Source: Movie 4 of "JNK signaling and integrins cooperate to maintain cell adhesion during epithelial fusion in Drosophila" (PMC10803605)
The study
During dorsal closure, the lateral epidermis on each side of the embryo moves towards the dorsal midline; the dorsal gap is initially covered by the amnioserosa, an extraembryonic one-cell-thick epithelium. The authors image living normal and mutant embryos to examine the roles of Jun kinase (JNK) signalling and integrins in this process.

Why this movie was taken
It shows a JNK pathway mutant, for comparison with wild type. The embryo is hep1/hep1; HS-Moe-GFP/+. hemipterous (hep) encodes the kinase that activates JNK; hep1 is a hypomorphic allele. Moesin-GFP (greyscale, single panel), induced by heat shock before closure, labels the actin cytoskeleton and so shows cell outlines and integrity. Dorsal view, anterior left, late stages of dorsal closure. Confocal time-lapse compiled from 20-30 optical sections; the methods give one stack per 5 min. The printed clock runs from 00:00 to 05:50, most likely hours:minutes. Scale bar 30 µm.

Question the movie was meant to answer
How do the epidermis, the amnioserosa and the boundary between them behave over time when JNK signalling is impaired?

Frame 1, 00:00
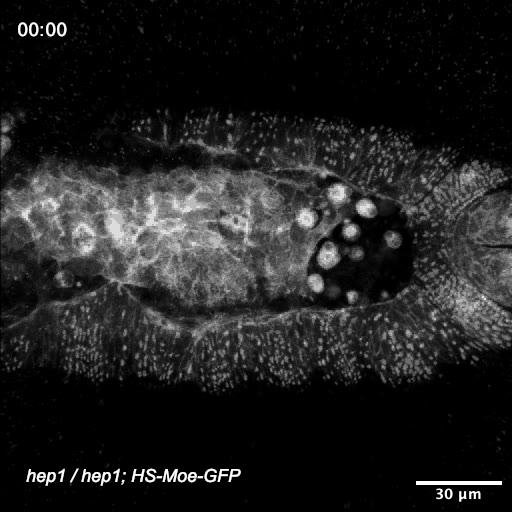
Dorsal closure joins two epithelia: the lateral epidermis, and the thin amnioserosa that fills the dorsal gap between its flanks. Normally, amnioserosa cells contract apically and leave the layer while an actin cable in the epidermal leading edge tightens and filopodia zip the flanks together at the canthi. All of this needs the two tissues to stay attached. Hep activates JNK, which in leading-edge cells drives expression of genes such as *dpp* and supports cable and protrusion assembly. The movie asks what fails when this signal is weakened.

This embryo is already in trouble. The dorsal side is still open, and dark spaces several micrometres wide separate much of the central tissue from both epidermal margins, suggesting that the boundary has torn or is detaching, although tissue dipping below the imaged sections could look similar. The central tissue, probably amnioserosa, perhaps with internal organs showing through, is crumpled, with uneven Moesin-GFP and few clear cell outlines. At its posterior end is a hole containing rounded cells, either dissociated amnioserosa cells or hemocytes. The epidermis remains a continuous sheet of dorsoventrally elongated cells with apical actin puncta. Its leading edge carries some actin but is scalloped, and peaks where a few strands still tether it to the central tissue, so tension is probably uneven.

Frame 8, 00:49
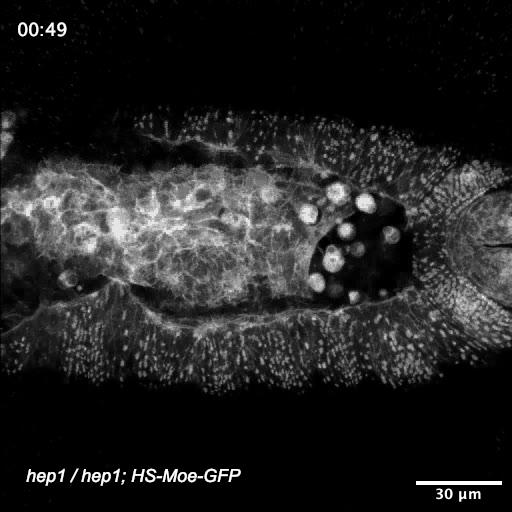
The tissues make no measurable progress between the only two distinct views available here, but that does not show a 49-minute stall. The same view of the embryo repeats from 00:00 to 00:42 while the clock runs, and the change to 00:49 is about what one ordinary 7-minute step brings. Across that change neither epidermal flank gains ground on the midline and the dark gaps beside the central tissue stay about as wide. A wild-type embryo with the same reporter, by contrast, almost closes an opening of about 45-50 µm by 02:13 on its own clock. Here the lower leading edge still holds an actin-rich band and its tethered peak, so the epidermis has not lost its actin. Possibly the band's force is too weak, or too poorly coupled to the central tissue, to move the sheet.

The central tissue looks slightly different at 00:49, with Moesin-GFP resolving into a finer mesh of filaments and cell outlines. This may be cortical actin reorganising as cells contract or detach, although a small shift in imaged depth could produce it. The rounded cells in the posterior hole move only a few micrometres, but with so little recorded time this cannot separate loosened amnioserosa cells from slow or resting hemocytes.

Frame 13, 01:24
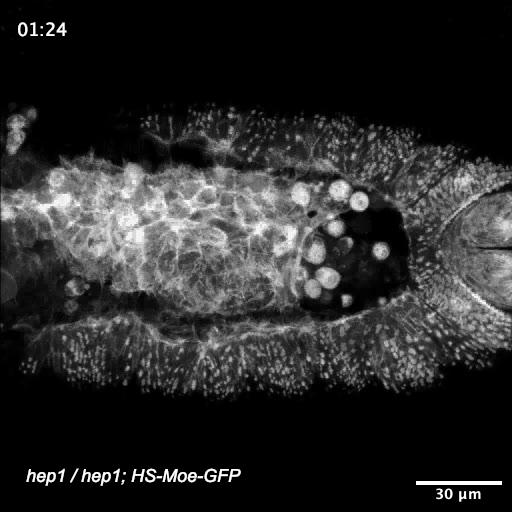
The lower epidermal flank has lost its last obvious tether and springs back, so closure is now reversing locally. The anterior peak of its leading edge separates from the central tissue by 00:56 and ends about 13 µm farther from the midline. About 10 µm of this comes between 00:49 and 01:10 and the rest more slowly, as expected of a stretched sheet released when its attachment fails. In other embryos the lateral epidermis is itself under tension that opposes the amnioserosa's pull (PMC9148979), which would supply the recoil. The neighbouring scallop recedes only a few micrometres and the posterior edge hardly moves, so this is not embryo drift. The edge flattens but stays continuous and actin-bearing: adhesion at the boundary gave way, while the epidermis held together. Weak JNK signalling probably left that attachment too fragile.

The central tissue is also coming apart. Its free posterior rim bunches into an actin-rich band, a small new opening appears beside it, and rounded cells emerge along it, one now in the main hole. Cells appearing at a fraying rim support detaching amnioserosa, though hemocytes engulfing debris could look similar.

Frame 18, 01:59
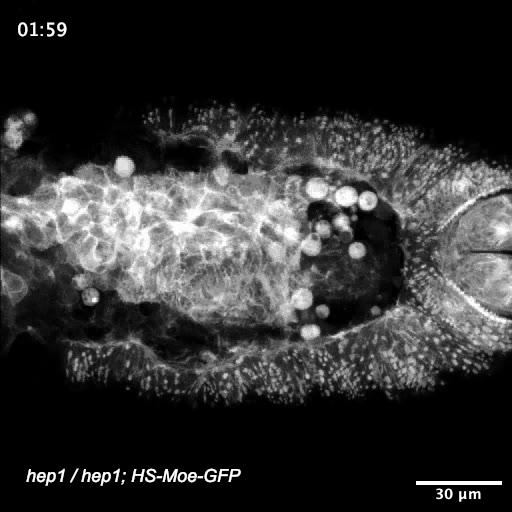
The lower epidermal flank keeps retracting, and the failure now spreads along it. Its anterior sheet moves about another 6-7 µm from the midline. The scallop that previously lagged recedes about as far, and the edge beside the posterior hole moves about half as much. The frontmost 10-15 µm of the sheet also fades from view, so its loss from the imaged surface has begun. The retreat is fairly steady, suggesting that the sheet is relaxing under its own tension, now barely opposed by the amnioserosa. The opposite flank withdraws too, but only by about 2 µm. A slight roll of the embryo could contribute, but the gap beside the anterior central tissue widens, so the tissues are separating.

The central tissue also tears. Between 01:38 and 01:45 its actin-rich posterior rim gives way, the small opening joins the main hole, and nearby rounded cells are displaced. Bright strands converging on a focus in the remaining tissue suggest continuing actomyosin contraction, which probably pulls on weakened junctions. A rounded cell also bulges out of its anterior side, favouring local detachment, though its identity remains uncertain. Faint mesh now visible within the hole is probably deeper tissue.

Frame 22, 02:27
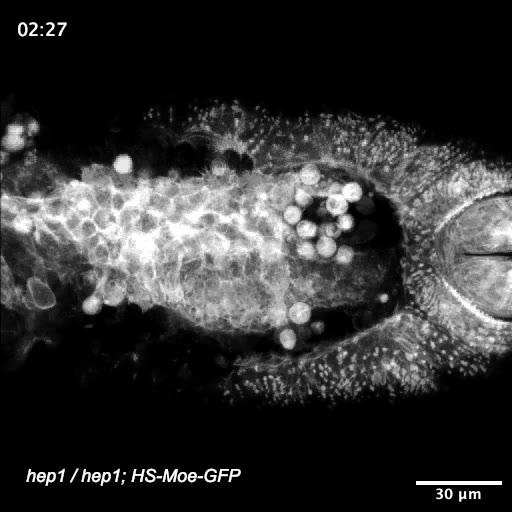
The lower epidermal flank loses its anterior part from view: between 02:13 and 02:20 about 50 µm of sheet and its actin-bearing edge disappear, after a slower retreat. That frame step carries about twice the usual motion everywhere, so a stack is probably missing and the loss may be less sudden than the clock implies. The posterior part remains continuous, and the opposite flank and posterior landmarks move by only about 2 µm. Probably the freed epidermis curled or slid down the embryo's side, out of the imaged depth, under its own tension, although a focus change or slight roll may exaggerate the loss.

Tissue also fills much of the lower half of the posterior hole, probably gut or other deep tissue bulging into it. The central mass shows closely packed outlines roughly 6-7 µm across. That lies within the range of late amnioserosa cells in a wild-type embryo with the same reporter, though below its largest cells, so it fits an amnioserosa that has contracted strongly; no tissue marker proves it. More rounded cells emerge at the posterior rim and cluster in the hole, which fits continuing dissociation of that tissue. Gathering hemocytes remain possible: in *crumbs* mutants, too, isolated cells around a disintegrating amnioserosa could not be assigned by shape alone (PMC4718732).

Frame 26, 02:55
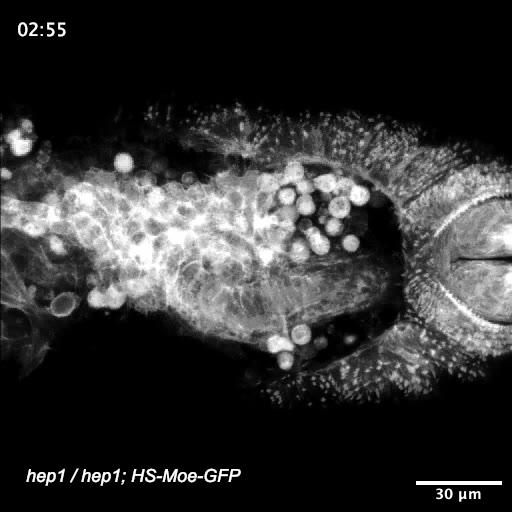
The covering layer over the exposed organ is coming apart. A sheet-like band crossing it thins from roughly 5 µm to a strand 1-2 µm wide, still anchored to rounded cells beside the lower gap. The band probably stretches as contraction and the bulging organ pull on failing junctions. As it thins, a curved wall of elongated, radially arranged outlines becomes visible and its lower side swells outward. This supports the earlier guess that it is gut, probably no longer contained by a closed dorsal surface.

The central mass also sheds more cells: its posterior rim frays back and additional rounded cells resolve there, while those already free shift only a few micrometres. This favours local dissociation over incoming hemocytes, though shape alone cannot identify the cells. At the anterior end, a larger cell with a bright cortex draws away from the tissue ahead of it, moving about 8 µm posteriorly and becoming more compact.

The lower epidermal flank retracts about another 4 µm, and its visible anterior end is lost posteriorly by 10-15 µm, mostly after 02:41. Measured against the posterior midline, however, both posterior flanks withdraw by about 2 µm. The failure is most obvious on the lower side, but the opposite flank is yielding too.

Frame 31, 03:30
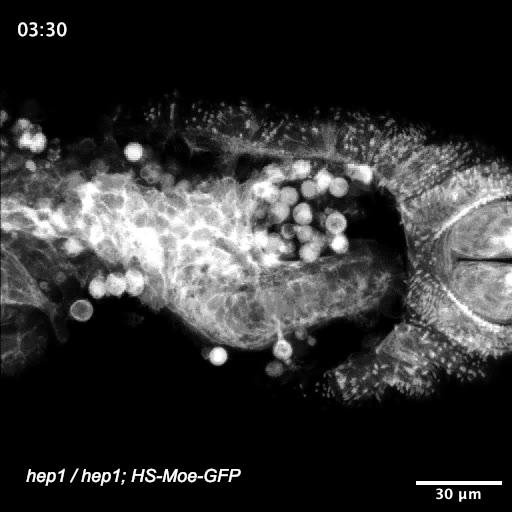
The lower epidermal flank continues to withdraw, and its visible anterior end is lost over about another 15-20 µm, mostly between 03:02 and 03:16. The opposite flank keeps actin along its edge and stays cohesive, but it does not hold position: it slides about 3-4 µm posteriorly and about 2 µm farther from the midline. Anterior tissue and loose cells shift about 4-6 µm posteriorly at the same time, while the posterior rim stays fixed. The dorsal tissues therefore seem to slump or be drawn backward together, rather than the whole embryo drifting.

One bright cell beside the probable gut detaches from its cluster and travels about 20 µm anteriorly, mostly after 03:16, looking elongated on the way and round at the end; movement during a stack could also smear it. The neighbouring rounded cell stays on its strand, so adhesion is failing cell by cell. The speed would suit a hemocyte (about 2-3 µm/min in other embryos, PMC5695906), but recoil or fluid flow could also carry a freed cell; rounded cells may therefore be of mixed origin. Most in the posterior hole move only a few micrometres. The gut-like wall stays continuous, arguing against general loss of tissue integrity.

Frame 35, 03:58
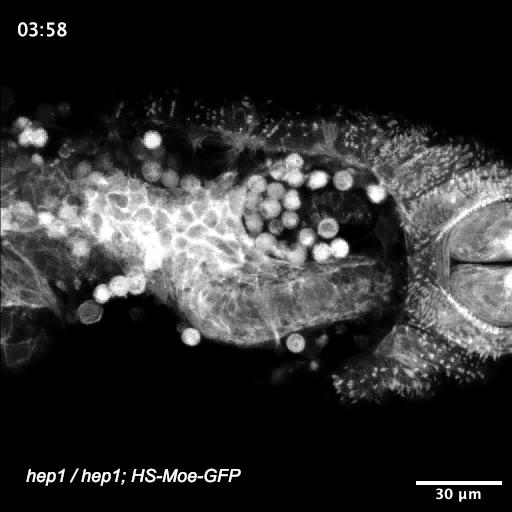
The dissociation continues cell by cell, and it exposes a more coherent tissue beneath. By 03:44 the frayed posterior rim of the central mass has become a smooth, concave, actin-rich edge, and packed polygonal cells with bright cortices lie behind it. Probably the loosely held cells have rounded off it, while the remaining cells keep their junctions and carry tension along this free margin, so cell adhesion is not failing everywhere. At the anterior end, the bright strand breaks up into separate rounded cells.

The rounded cell tethered beside the probable gut comes off its strand between 03:37 and 03:44 and sits about 5 µm away, while the strand persists. The cell freed earlier moves another 12 µm anteriorly along the gut surface, in two bursts, whereas the loose cell near the opposite flank moves about 8 µm posteriorly. Such different paths argue against one bulk flow and leave hemocyte migration possible.

The lower flank loses perhaps another 5-10 µm of visible anterior sheet, and the opposite flank still does not advance.

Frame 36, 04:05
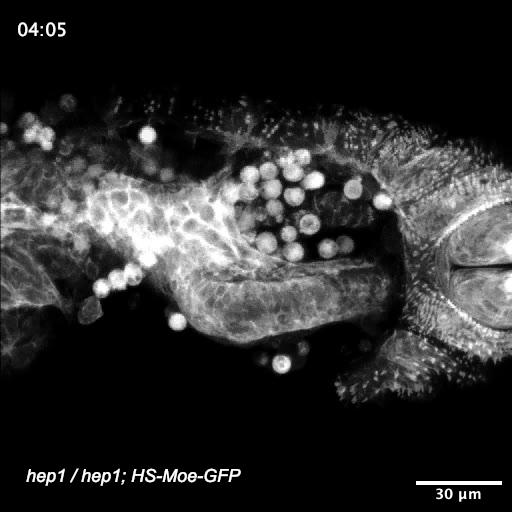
The last strand across the probable gut fails, and the covering tissue draws back from it. The thin band, still crossing the organ at 03:58, is gone by 04:05, while actin-rich tissue lies gathered along the organ's midline-facing side, separated by a narrow dark cleft. Probably the overstretched strand snapped and recoiled, although the break itself falls between frames. The exposed wall now shows more regular cell outlines and remains continuous.

The central mass also loses its smooth posterior rim: its margin becomes ragged, rounded cells there separate, and remaining cells elongate obliquely toward the gut, suggesting that tension has been redistributed. The earlier inference that this margin was stably held together was therefore too strong.

The rounded cell that left the strand moves about 9 µm, mainly away from the midline, and another beside the gut moves about 7 µm anteriorly and toward the midline. Recoil, fluid flow or migration could each contribute. The opposite epidermal flank still does not advance.

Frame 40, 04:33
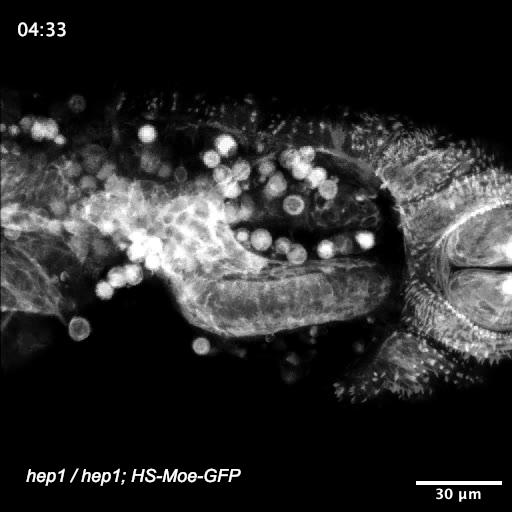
The central tissue shrinks back beside the opposite epidermal flank as well. Its shoulder there grows bumpy by 04:19 and then draws back several micrometres toward the midline, while a group of rounded cells moves about 10 µm anteriorly into the widened gap. The flank stays cohesive but does not advance, so the failure again lies in the contact between tissues.

The central mass still pulls itself together: its ragged posterior rim becomes a smooth, actin-rich arc, and its obliquely stretched cells become more polygonal. This probably reflects cortical contraction after cells shed, so the margin both frays and re-forms.

At the anterior end, far from the remaining lower flank, the free cell with a bright cortex turns from angular to round between 04:12 and 04:19. It was already detached and had been round at 03:30, so it is a deformable, possibly living cell rather than an epithelial cell seen rounding as it detaches. The free cell beside the gut appears to reverse course, moving about 13 µm posterolaterally from 04:19 to 04:26 and looking elongated. Another crosses the hole by roughly 15 µm. Hemocyte migration or local fluid flow could explain both.

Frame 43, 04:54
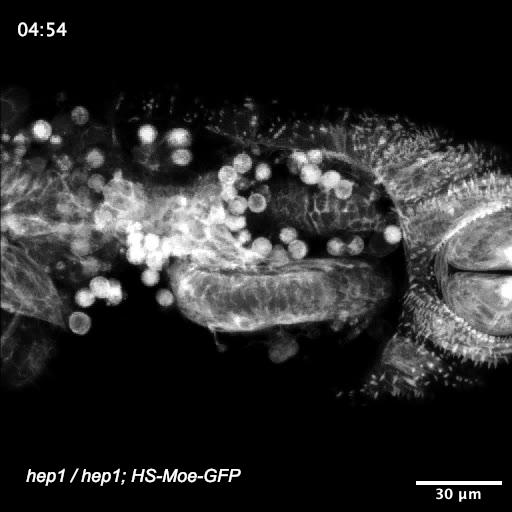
The central mass is losing its grip on the probable gut. Between 04:33 and 04:40 the tissue over the gut's anterior shoulder draws back, leaving a cleft and a blunt, rounded gut end. A chain of rounded cells emerges in the cleft by 04:54. The smooth posterior arc breaks up too, with separate rounded cells lining it, so its re-formation was only transient. Continuing contraction probably pulls cells off through weakened contacts. The gut wall keeps regular, transversely arranged cell outlines, and similar outlines sharpen in the deep tissue of the posterior hole, probably another gut loop, although a focus shift could help.

The free cell below the gut turns again and travels about 20 µm anteriorly and toward the midline. Within the hole, one cell moves about 13 µm anteriorly, mostly from 04:40 to 04:47, while another moves about 10 µm posteriorly to its margin. These opposing paths further favour some hemocytes, though local eddies remain possible. The opposite epidermal flank stays intact but does not advance.

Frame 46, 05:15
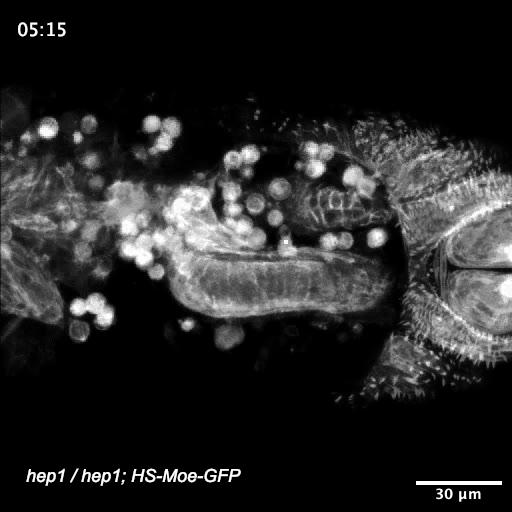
The central mass contracts into a compact bundle while its contacts keep failing. By 05:08 its cells line up obliquely toward the gut-like organ, and by 05:15 they form a taut posterior edge, separated by a dark cleft from the rounded cells that had bordered it. A thin strand still reaches some of them, so adhesion probably gives way under pull. The tissue linking the bundle anteriorly also dims and thins.

The opposite epidermal flank, cohesive until now despite its slow withdrawal from the midline, loses its anterior sheet and edge from view. The clearest drop comes between 04:54 and 05:01 and the loss continues to 05:15, while the posterior part stays cohesive. It may be withdrawing down the side as the lower flank did, though a focus shift or roll is possible.

The gut shifts 3-5 µm toward the midline, keeping a continuous wall, and ladder-like outlines sharpen in the deeper loop. Below the gut, a broad, dim body about 10 µm across moves about 19 µm anteriorly. It is larger than the loose cells, which measure about 6 µm, so it may be a cell cluster, a cell that has engulfed others, or a piece of tissue. A small body, probably freed from the tether there, moves about 11 µm the same way. Their shared direction suits local flow as well as cell migration.

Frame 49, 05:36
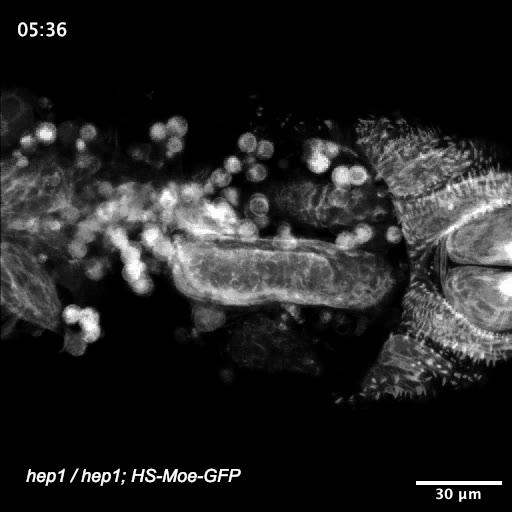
The central mass gives way rather than holding its taut posterior edge. Its shoulder near the opposite flank shrinks back between 05:15 and 05:29, the thin strand there is lost, and a low actin-rich mound remains on the gut. Rounded cells line the broken margin, so contraction probably outlasts the adhesion that could turn it into closure. Anteriorly, a clump of rounded cells extends into a chain away from the midline, still touching, so some contacts persist.

The gut shifts about 3-4 µm toward the midline with its outer wall unbroken and slightly indented by 05:36. Its regular transverse outlines give way to irregular ones, while mesh-like deep tissue appears beside it; contraction, organ movement, a slight roll or a changed focal plane could contribute.

The opposite epidermal flank loses more visible anterior sheet, while its posterior part stays cohesive. Near the anterior loose cluster, a round cell becomes angular by 05:29. Such spreading would suit a living hemocyte, although being squeezed or pulled could also do it.

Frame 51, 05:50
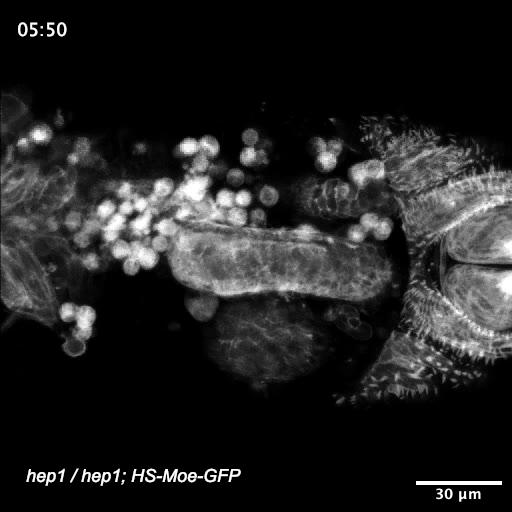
The central mass finishes coming apart as a tissue. By 05:43 its mound on the gut thins and its cells loosen, and by 05:50 most of it has resolved into separate, bright, rounded cells packed at the gut's anterior end, with only a small strand-bearing remnant. The anterior chain does not spread further; it collapses toward the midline into this cluster, so the cells still stick loosely even though sheet-like organisation is lost. Three cells near the opposite flank move together about 10 µm posteriorly, mostly after 05:43, which suits passive transport or recoil better than independent migration.

Below the gut, filament-rich deep tissue swells into view as a dome, probably viscera bulging through the open dorsum, although a focus change could contribute. The gut wall stays continuous.

Both posterior epidermal remnants remain cohesive and carry apical actin spikes where puncta stood at the start, probably developing hairs or denticles. The movie therefore ends with the dorsal side open: the epidermis apparently keeps differentiating, while tissue attachment has failed.

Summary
Dorsal closure depends on lateral epidermis and amnioserosa staying attached while amnioserosa contraction, a leading-edge actin cable and zippering bring the flanks together. JNK signalling supports this in leading-edge cells. In this *hep1* embryo the dorsal side is already open at 00:00, with dark gaps beside the central tissue and a posterior hole. Neither flank advances. By 00:56 the lower flank loses its last obvious tether and springs back; between 02:13 and 02:20 about 50 µm of its anterior sheet leaves view. The other flank withdraws more slowly and loses its anterior sheet from about 04:54 to 05:15. Between the posterior parts of the flanks the distance grows from about 60 to 89 µm, both ending about 15 µm farther from the midline. Meanwhile the central tissue contracts, tears and sheds rounded cells, exposing a probable gut from 02:27. Polygonal cells still share bright cortices at 03:58, but the mass loses its grip on the gut by 04:54, and mostly separate, rounded cells remain by 05:50. The probable gut wall and both posterior epidermal remnants stay coherent, so the failure is mainly of tissue attachment and central-tissue cohesion.

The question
The movie answers partly. The boundary is the clear weak point: gaps flank the central tissue at 00:00, and the lower flank retracts while keeping a continuous, actin-bearing edge (01:10-01:59). The epidermis coheres but the gap widens, and the anterior sheets later vanish from view, perhaps by sliding or curling away. The central tissue then fragments (01:59, 03:58, 04:54, 05:50). The authors' legend reads this as epidermis detaching from amnioserosa, then amnioserosa cells separating and undergoing apoptosis, and internal structures protruding. The order and the protrusion fit what is visible; apoptosis is not reported by Moesin-GFP. A wild-type embryo with the same reporter almost closes by 02:13 without such tearing, and a second *hep1* embryo, with LifeAct, narrows its opening first and then detaches and breaks into similar rounded cells. Limits remain: the first detachment precedes the movie, the same view repeats from 00:00 to 00:42, and every fifth step carries about twice the usual motion, so rates and suddenness are approximate. Neither JNK activity nor integrin is visible, and single embryos cannot exclude heat-shock or imaging damage.

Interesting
First, apical actin puncta in the posterior epidermis become spikes by 03:58-05:50, probably hairs or denticles. The wild-type and second *hep1* embryos form similar spikes, so differentiation probably proceeds independently of closure. The change is clear, its identity fairly likely; cuticle preparations and a marker of Shavenbaby targets would test it.

Second, visible rounded cells rise from about ten to more than thirty, keeping a diameter near 6 µm. That is close to the outlines packed in the contracted central tissue, so a mainly amnioserosal origin is likely. Some cells reverse course at about 2 µm/min, within the range of hemocytes, and one free anterior cell alternates between angular and round, so a minority of hemocytes is plausible; my confidence is moderate. Amnioserosa and hemocyte markers with a caspase reporter would separate shed, migrating and dying cells.

Third, the anterior sheets disappear about two and a half hours apart, yet the posterior flanks end almost equally displaced from the midline. The tissue probably relaxes on both sides, with the lower side released earlier. The widening is clear in this embryo, but roll or focus could exaggerate the sudden losses; laser-cut recoil, integrin imaging and several embryos with deeper stacks would test it.

